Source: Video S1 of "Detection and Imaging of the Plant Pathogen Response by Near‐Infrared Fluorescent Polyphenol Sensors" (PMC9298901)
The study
The authors make carbon nanotube sensors whose near-infrared fluorescence changes on contact with plant polyphenols (defence chemicals), and test them in solution, in plant extracts and in agar around living roots.

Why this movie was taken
It is part of the root imaging. A soybean (Glycine max) seedling lies on agar containing the sensor and is imaged remotely with a near-infrared camera. Videos S1 and S2 cover elicitor treatment (wounding plus a cell wall β-glucan from the pathogen Phytophthora sojae) and its control; this one is probably the elicitor, but no label confirms it. One panel: the root is overlaid in black; false colour in the round field probably shows sensor fluorescence relative to the start (polyphenols dim this sensor). No colour key, scale bar or treatment-site mark is visible in the frames supplied. The clock runs 00:00 to 10:00, apparently hours:minutes, in 21 frames, about 30 min apart if evenly spaced.

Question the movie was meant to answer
Does the sensor signal in the agar around the root change over time, and if so where and when?

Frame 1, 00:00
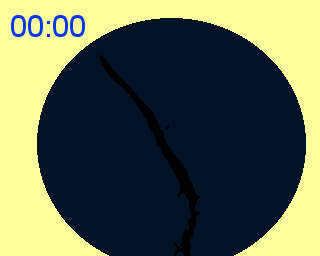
A soybean seedling's root lies on agar loaded with carbon nanotubes, whose near-infrared fluorescence dims when polyphenols bind, so the gel can report what the root releases. The root tapers to what is probably its growing tip, while short side projections on the older part are probably emerging lateral roots.

From other work, soybean roots steadily exude some isoflavones, which also signal to nitrogen-fixing rhizobia, and store more as sugar conjugates in vacuoles. Wounding can spill these stores, and enzymes free the active forms. Separately, root cells recognise *Phytophthora* β-glucan as a sign of attack and switch on phenylpropanoid and isoflavonoid genes, making antimicrobial glyceollins over hours. The experiment probably asks whether such a response reaches the agar: rapid leakage should appear early at the wound, new synthesis later, and both should spread outward only by millimetres over hours as the molecules diffuse.

At 00:00 the sensor signal is uniform right up to the root surface, with no halo at the tip, the laterals or any visible wound. If this frame is the reference, that evenness is built in: it sets the baseline for later change but cannot show that the root was releasing nothing beforehand.

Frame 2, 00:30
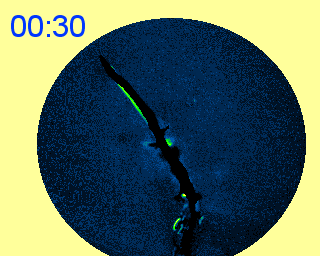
The agar has begun to respond locally, mostly around the middle of the root, which probably means molecules are leaving there. A weak, soft-edged halo now surrounds this stretch, with a compact stronger patch on one flank and a fainter one at the end of a side projection. Small phenolics diffuse a millimetre or two in half an hour, so the halo fits early leakage. New glyceollin synthesis usually takes hours, so wound-released stores or steady exudation are likelier sources. A review of this sensor describes dimming around elicited soybean roots (PMC9313876), but without a colour key I can't confirm that this change is dimming.

The sharp strip along one side of the younger root is probably mostly root movement. Tissue newly covers agar along the opposite side, and nearer the tip the two sides swap, as expected if the root bowed slightly and uncovered gel. The thin arcs beside the older laterals could arise similarly. The side projections that now look longer are too fast for growth. One joins a fragment already present at 00:00, so these laterals were probably there and have shifted or settled onto the gel.

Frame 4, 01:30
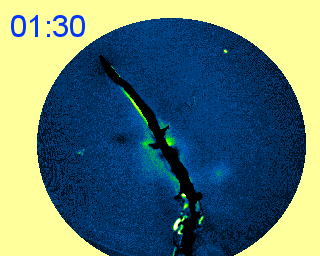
The middle stretch of root is still loading the agar with what are probably phenolics, and faster than diffusion thins them out. The halo strengthens steadily through the hour, its contrast with distant agar more than doubling, and it widens on both flanks. It is broadest on one side, running from the end of a side projection back to the older laterals, while its strongest point is still the compact patch on the other flank. Several epidermal sites or emerging laterals probably feed it, rather than one wound. The tip hasn't visibly advanced and has no halo, so secretion by the root cap isn't the main source. Agar beside the tip already rises slightly less than the rest of the field.

Stored isoflavones, freed from their sugars, still fit best. Defence genes may already be switching on, but glyceollin usually takes longer to accumulate.

A separate patch is growing in the agar away from the root. Its own peak argues against simple spread from the main root; a buried lateral or applied droplet could explain it. The whole field also shifts, too far out for diffusion, so some change is sensor or lighting drift. The strip along the younger root stays sharp, favouring displacement.

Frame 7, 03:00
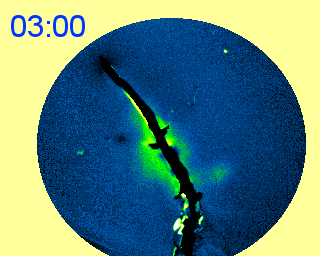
The middle stretch of root is still releasing what are probably phenolics, and the releasing zone is lengthening toward the tip. The halo now runs further along the younger root and fills in on the opposite flank, with high points beside the side projections. Over these 90 minutes its core contrast with distant agar rises by about two thirds, and the area clearly above that agar nearly doubles. The gains are similar in each half hour, so supply shows little sign of slowing. By three hours, new isoflavonoid synthesis could be joining the stored pool, but no second surge marks its start.

The separate patch gains little after 02:00, while a faint bridge forms between it and the root, probably two plumes meeting.

The agar around the tip now lags clearly behind the field. It does not fall below its own starting level except right against the tissue, but after 02:00 one side slips back slightly while distant agar keeps rising. If the halo means dimming, the sensor there is relatively brighter; different exudates, perhaps reducing compounds or altered pH, could do this, as could slight tip movement or shading.

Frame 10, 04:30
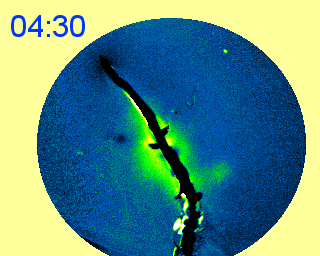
The middle stretch of root keeps loading the agar with probable phenolics, and release still outpaces loss by diffusion. The halo gains in small, even steps, and even against the rising distant agar its area grows by about a third. On the stronger flank its core is now nearly continuous from the side projection to the older laterals, so neighbouring sources are probably merging. By now induced isoflavonoid synthesis could plausibly sustain the supply, but a smooth rise can't separate it from continued leakage.

Part of that flank peaks slightly away from the root, with a weak gap against its surface. Agar loaded by the root should peak at contact, so shading or a small root shift probably masks the signal there. The strip along the younger root strengthens with the halo, so secretion probably adds to the displacement that first exposed it.

The bridge to the separate patch firms up, while the patch's own contrast with the field hardly changes. The whole field rises too, which exaggerates the spread. The agar around the tip keeps lagging behind it. The tip does not advance over fresh agar, where new growth would show as tissue beyond the original outline, so elongation is probably very slow or stopped.

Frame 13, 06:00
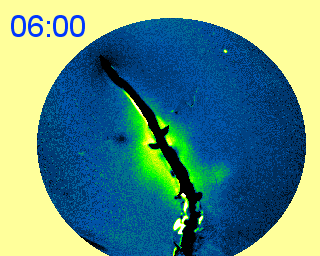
The middle stretch of root is still supplying probable phenolics, with release outpacing loss into the gel. In absolute terms the halo seems to stall between 05:30 and 06:00, but distant agar drops back at the same time. Measured against that agar, the halo keeps rising on both flanks, more slowly than before 03:00. The strongest gain lies on the stronger flank toward the older laterals, and the halo's area still grows by about a sixth. This slowing could reflect wider diffusion, falling release or partly filled binding sites, but the nanotubes here are not saturated. Induced synthesis could be contributing, yet no second rise marks it.

The separate patch gains nothing, and its peak stands out less from the bridge, which strengthens at its root end. That fits a limited deposit spreading out better than a lateral that keeps secreting.

The shared drop by 06:00 shows that part of the field-wide change is drift rather than accumulating exudate. The agar around the tip still lags, and on one side its deficit against the field deepens. The tip itself still has not advanced.

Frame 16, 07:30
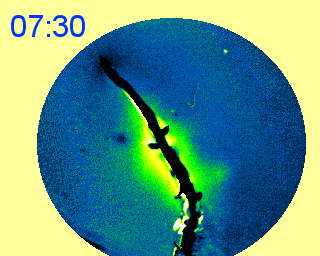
The middle stretch of root probably still supplies phenolics, and the nanotubes around it can still respond. Against distant agar, the halo gains about as much over these 90 minutes as over the previous 90, in even half-hour steps. The stronger flank fills in from the side projection to the older laterals, gaining most near those laterals, and the weaker flank rises too. The distant agar has also risen again, so part of the raw gain, and some of the apparent widening, is drift. A modest late supply of induced isoflavonoids would fit, but so would slow continued leakage.

The separate patch has almost lost its own peak as the bridge to the root fills in, as expected if a limited deposit is spreading into the root's plume.

The agar on one side of the tip falls further behind while the field rises, so drift alone can't explain it. Local exudate chemistry or shading remains possible, and the tip still hasn't advanced.

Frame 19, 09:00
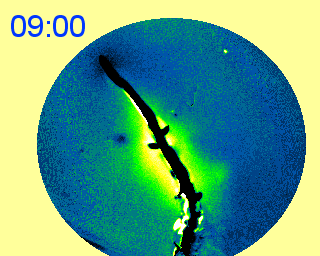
The middle stretch of root probably still supplies phenolics, though slowly. The halo strengthens in small steps, and on the weaker flank the high signal now runs more continuously along the root surface from the side projections toward the older laterals. The stronger flank gains as well, again most near those laterals. These near-root gains fit continued release, with the nanotubes there still responsive. The distant agar rises over the same 90 minutes, which explains part of the gain and of the apparent widening, though against it the halo's area still grows by about a tenth. In wounded soybean seeds treated with *Phytophthora* glucan, glyceollin I reached its maximum at 24 hours (PMC6152012). At nine hours induced synthesis could therefore be under way here, but this gradual change could equally be continued leakage of stored isoflavones.

The separate patch is now little more than a shoulder of the root's plume, which supports diffusive merging.

The tip becomes blunter and thicker from 08:00, mostly between 08:30 and 09:00, without advancing. Tissue is newly covering agar beside the original outline. Slow swelling is possible, as is a slight sideways shift or settling of the tip. The agar beside it still lags behind the field, so the tip's surroundings still differ from the releasing zone.

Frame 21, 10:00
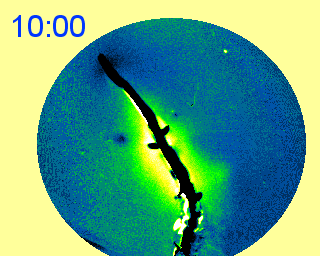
The middle stretch of root probably keeps supplying phenolics to the end, mainly beside the older laterals. Over this last hour the halo gains slightly there on both flanks, more on the stronger one, while the patch beside the side projections on the weaker flank has levelled off. Against distant agar its area no longer grows. A persistent peak close to the root suggests that release still roughly keeps pace with diffusion. Some distant agar rises too, so drift contributes. The separate patch remains a shoulder of the plume.

Across ten hours, the signal rises early and then slowly, with no second surge. Leakage of stored isoflavones could explain the start; induced glyceollin synthesis may have joined later, but this sensor reports polyphenols as a class and can't separate them. Linking the response to elicitor or wounding needs the control.

The tip keeps thickening slightly, and its outline shifts forward by a small fraction of a root width between 09:30 and 10:00. Slow elongation is possible, but swelling or slight movement would look the same. The agar around the tip still lags behind the field, so exudation or local chemistry probably differs along the root, though shading remains possible.

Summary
Soybean root cells store isoflavones as sugar conjugates and can make antimicrobial glyceollins over hours when they sense wounding or pathogen glucan. Phenolics that escape diffuse into the agar and bind the nanotubes, so the gel records where the root releases them.

The 00:00 frame is exactly uniform because it is the reference. By 00:30 the middle stretch of root has a weak halo, and the root has shifted slightly. The halo strengthens quickly and almost evenly to 03:00, lengthening toward the tip. By 04:30 its stronger flank is nearly continuous between the side projections and the older laterals. Its contrast with distant agar then keeps rising more slowly. The apparent stall at 06:00 is a field-wide drop, and only in the last hour does its area stop growing. The signal stays highest close to the root, as expected if release at least keeps pace with diffusion.

A separate patch is visible by 01:00, stops gaining on the field by about 02:00 and gradually merges with the halo. The agar around the tip lags behind the field, faintly at 01:30 and clearly by 03:00. The early start favours stored isoflavones; later synthesis is plausible, but no second surge marks it.

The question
Yes, the signal changes over time, but this movie answers the question only partly. Where and when are fairly clear: 01:30 shows the early halo along the middle stretch, 04:30 its extension and filling in, and 07:30 and 10:00 slower strengthening, mostly toward the older laterals. Contrast with distant agar supports a real local response despite drift. The paper's companion ten-hour recording, probably the control, shows similar field drift but no halo along its middle root, though a halo does grow at its base near the laterals. That supports a local source here, but one unlabelled root cannot prove an elicitor effect. The halo's outer limit is less certain, and the bright fragments beside the oldest part and the sharp strip along the younger root partly reflect displacement.

The frames cannot show the sign of the change without a colour key. A review reports dimming in this experiment (PMC9313876), yet tissue newly covering agar reads opposite to the halo. If that tissue simply blocks the light, the halo would be brightening, so the sign needs the raw images. Which polyphenols are involved, and whether elicitor or wounding caused the change, needs chemistry, the treatment site and replicated controls.

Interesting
1. The tip's surroundings lag behind the field from 01:30, and more deeply on one side by 10:00, without falling below their start except against the tissue. Agar along the companion root's middle stretch lags too, so this may be ordinary beside a root that releases little, rather than special to the tip. Root exudates, pH, reducing compounds or shading could cause it. I am fairly sure of the pattern but unsure of its cause. Pair the sensor with a polyphenol-insensitive nanotube and a pH dye, and add an inert root-shaped object.

2. Release centres on the middle stretch near the side projections, and late gains concentrate beside the older laterals. Lateral root emergence may breach outer tissues, or these cells may hold larger isoflavone stores; an undisclosed wound is equally possible. The companion root's halo also sits near laterals at its base. I am fairly sure of the location, much less of the cause. Map wounds and laterals, and compare segment exudates by mass spectrometry.

3. The tip barely advances in ten hours and thickens after 08:00, whereas the companion root's tip visibly grows by about one and a half mature root widths. Defence or damage may have halted elongation here, but seedlings vary and slight movement could mimic thickening. I am confident of the difference, not of its cause. Track tip growth in many elicited and control roots.

